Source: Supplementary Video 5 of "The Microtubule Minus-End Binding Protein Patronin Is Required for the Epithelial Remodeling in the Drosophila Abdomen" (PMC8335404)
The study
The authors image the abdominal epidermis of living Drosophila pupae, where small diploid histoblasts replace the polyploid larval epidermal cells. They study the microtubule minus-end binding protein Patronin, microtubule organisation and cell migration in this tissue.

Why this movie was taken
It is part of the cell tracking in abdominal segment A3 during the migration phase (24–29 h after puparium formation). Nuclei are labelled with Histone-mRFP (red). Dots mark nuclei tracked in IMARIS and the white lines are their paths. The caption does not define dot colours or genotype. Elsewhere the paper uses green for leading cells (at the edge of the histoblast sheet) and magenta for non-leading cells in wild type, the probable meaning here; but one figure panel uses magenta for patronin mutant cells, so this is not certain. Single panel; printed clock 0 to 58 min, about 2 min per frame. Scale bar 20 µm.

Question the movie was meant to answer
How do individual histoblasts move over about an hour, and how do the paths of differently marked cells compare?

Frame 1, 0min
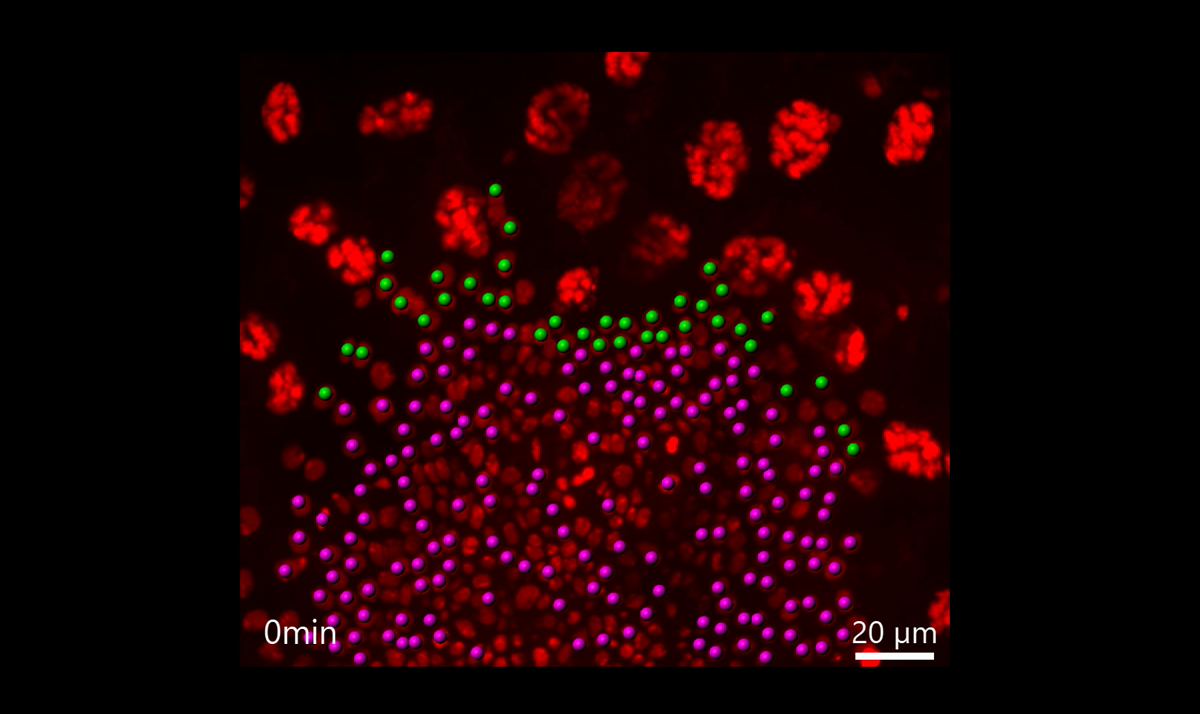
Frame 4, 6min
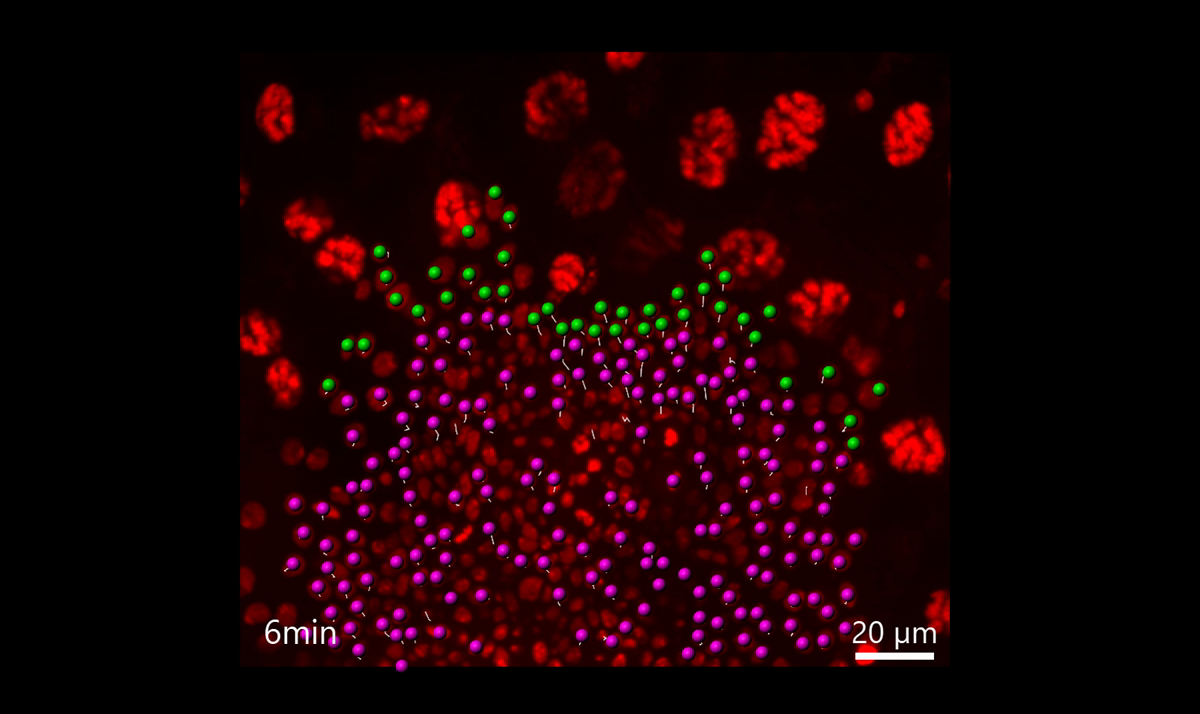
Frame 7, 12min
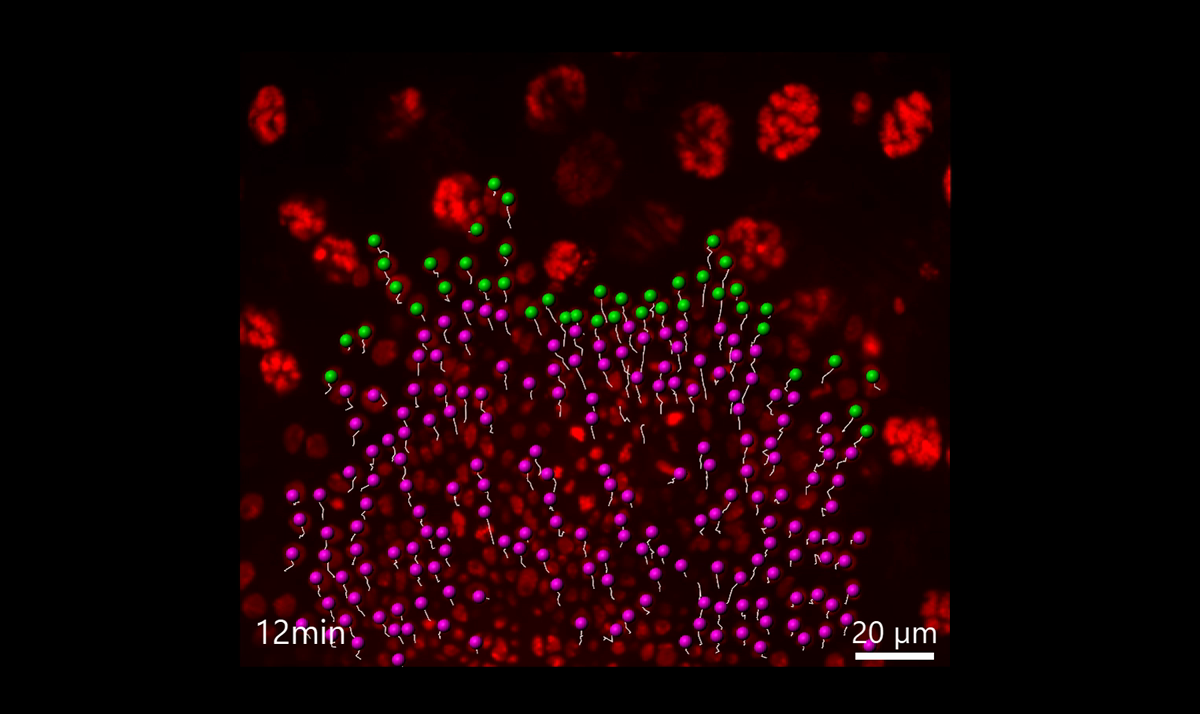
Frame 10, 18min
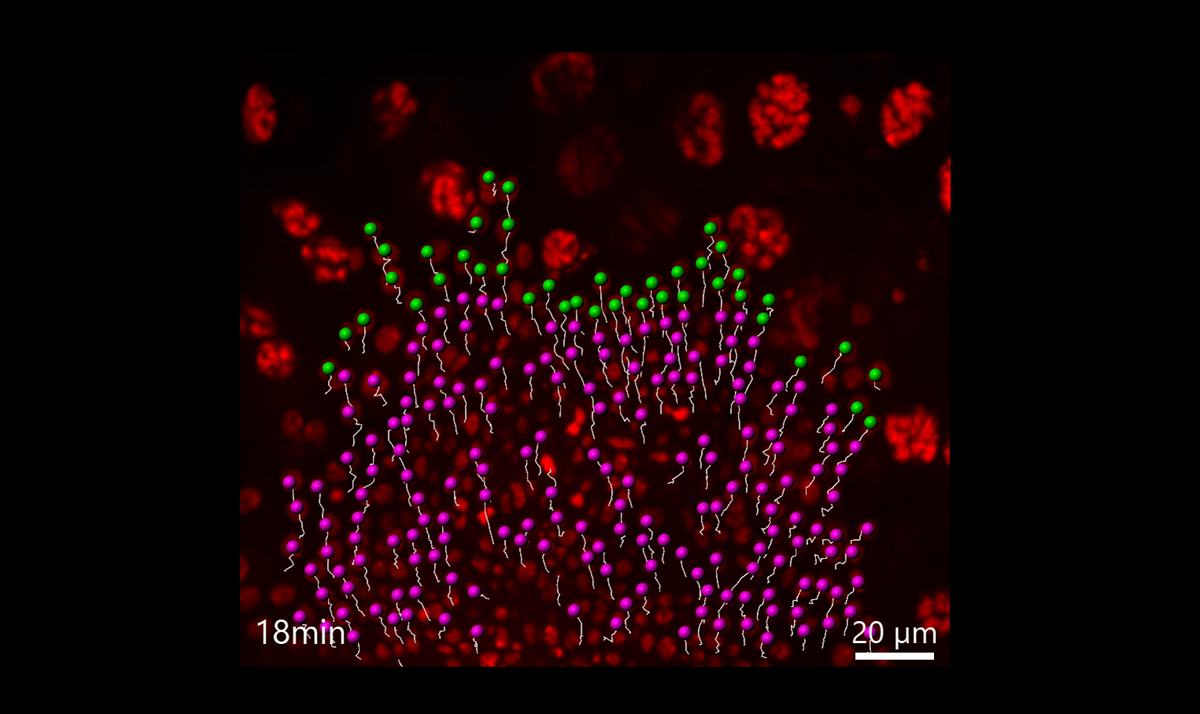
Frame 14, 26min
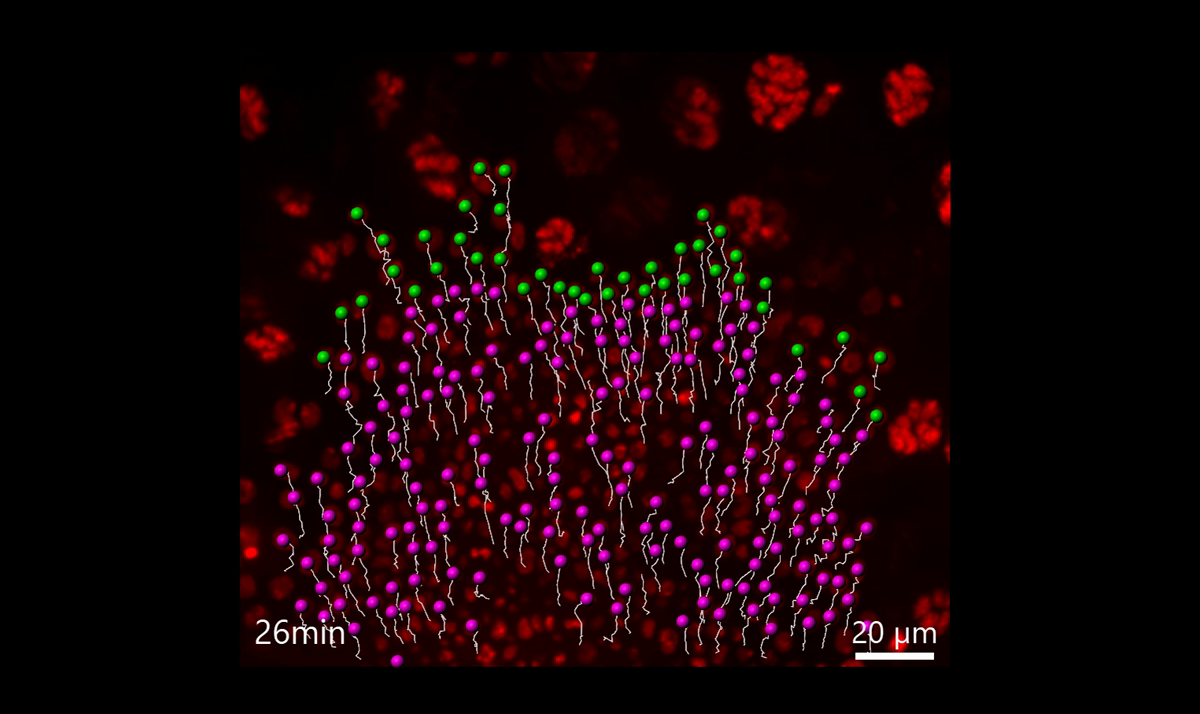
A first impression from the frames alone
Most of the front's displacement is shared with the larval layer; net penetration between larval cells is small. Seen: the tip beside the large larval nucleus advances about 30 µm in the hour, but that nucleus advances about 22 µm, so the tip gains only about 8 µm on it. The recess nucleus moves about as far as the sheet, and larval nuclei well ahead also travel forward. The slow flank nucleus argues against stage drift. Inference: much of each path may record flow of the combined epithelium rather than a histoblast crawling past larval cells. Raw path length and speed, the usual readouts for a Patronin phenotype, would then mix tissue flow with invasion. Known from other work: larval cells can migrate actively.

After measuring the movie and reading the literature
Many larval cells travel with the histoblast front
In this hour-long movie 9 of 16 trackable large larval nuclei moved toward the back midline at 80% or more of the speed of nearby adult-precursor cells, while others lagged, slid sideways or were passed; larval cells moving along with the front are already described in this tissue.

What cannot be answered comes first: nothing here tests force, and no usable control-versus-patronin comparison of larval-relative speed exists in these movies.

The histoblast sheet closes the fly abdomen by moving dorsally while large larval epidermal cells (LECs) are removed. A path drawn on the image mixes travel of the whole epithelium with advance at the LECs' expense. The first reader claimed that the first dominates.

In this movie 33 leading and 114 non-leading dots moved dorsally 24.4 and 22.4 µm in 58 min. Of 16 trackable larval nuclei, 9 moved at least 0.8 times as far as their nearest histoblasts, 5 moved further, and 4 moved less than half as far; the median is 0.83 with an interval of 0.46-1.04. Among nuclei ahead of the front the count is 8 of 11 (median 0.91). My earlier figure of 1.04 came from nine of these, omitting two laggards, and only four span the whole hour. The reader's figures hold at the right tip (about 30 against 22 µm) and recess (27 against 30). At the left tip the larval nucleus H outran the front (36 against 19-25).

The claim fails at the sides: N, O and Z were overtaken by 15-17 µm, although R kept pace, and two larval nuclei at the right shoulder disappeared with small nuclei in their place. Two nearly static nuclei exclude rigid stage drift.

Nor does it generalise. In Video 1 the ratio reached 0.8 in 3 of 10 half-hour windows on the left and 0 of 10 on the right. Early on, LECs ahead barely move while histoblasts advance 8-10 µm/h; later the right front moves 14-16 µm/h against LECs at 5-6. Video 4 is compatible, but has two nuclei, a focus/brightness jump and method-dependent speeds.

The likely account is that this pupa's central LECs are in the dorsal phase described by Bischoff 2012: LECs migrate posteriorly, then dorsally, as a coherent sheet, with a lateral row persisting between segments, and may pull the histoblasts or run ahead. What remains new is a displacement ratio from one pupa. Calling the shared part 'flow' is inference, since pushing, pulling and joint crawling look alike.

The source paper (Fig. 5, Suppl. Figs. 3-5) tracks histoblasts only and reports raw speeds, while acknowledging an active LEC contribution. The caution about its readout is fair, but untested.

Verdict: observation partly confirmed, true for many nuclei ahead, false for several; interpretation partly supported; the biology is already known.

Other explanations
1. Rigid stage or pupa drift: about 0.03. Two nuclei nearly static in the same frames. Bending or internal movement of only the middle region: about 0.07, not excluded, no fiducial.
2. Tracking or selection error creating the match: about 0.1. Result holds across tracker radii and neighbour numbers and reverse error was about 0 for the 14 main tracks, but the 'ahead' group was picked afterwards and only four of its nuclei span the hour.
3. If the kinematics are right, who drives? (a) Histoblasts push passive LECs, about 0.3: early Video 1 LECs are still while histoblasts advance; against, H outran its nearest histoblasts by 16 µm. (b) LECs pull or vacate space, about 0.3: five of 16 LECs moved further than nearby histoblasts, and published Rho1-V14 in LECs slows closure from 32 to 23 µm/h; against, Video 1's right front. (c) Both active, about 0.4, favoured by published work. Not separable here.

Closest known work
Nearest: PMC3314956 (Bischoff 2012, opened in passages). Same: LECs move posteriorly, then dorsally from about 28 h APF, as a coherent epithelium and 'relocate dorsally before they die'; nuclear-label trajectories; closure 32±5 µm/h; one lateral row of later-delaminating LECs between segments, which may correspond to the laggards here; pulling versus 'running away' discussed. Left as new: only a LEC/nearest-histoblast displacement ratio for one pupa, not seen in the passages read (its figures were not viewed).
PMC7132776 (opened): LEC migration then constriction and dorsal repolarisation; about actomyosin, not relative speed.
PMC4538364 (opened): same raw front-speed readout (15 µm/h control, about 6.5 mutant); no LEC reference frame in passages read.
PMC8967408, PMC11472926: search listing only. Bischoff & Cseresnyes 2009: cited in opened papers, not found by search.

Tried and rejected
Template-matching chain: slipped off nuclei such as N and H, not used. LoG peak tracker: lost most nuclei; agrees for J (30.8 µm), R (18.1) and P (15.8). Mean-shift tracks A, B, M, Q failed the reverse check; A and B restored for the frames before they jump (15 and 20 frames) because leaving them out favoured the claim. L converged onto small nuclei after fading. Video 4: red brightness jumps at frames 9-10 (24.8 to 34.8), intervals across it dropped; phase correlation reflects static structure and gives no drift value; remaining rates LEC a 36.7 then 15.7 µm/h, LEC b 27.3, histoblast-region medians 30.3, 23.5, 30.7, while an earlier dot-linking measure gave histoblasts 18.8-22.3, so Video 4 speeds depend on method. Video 1 fixed-box flow gave the same trend as the automatic front.

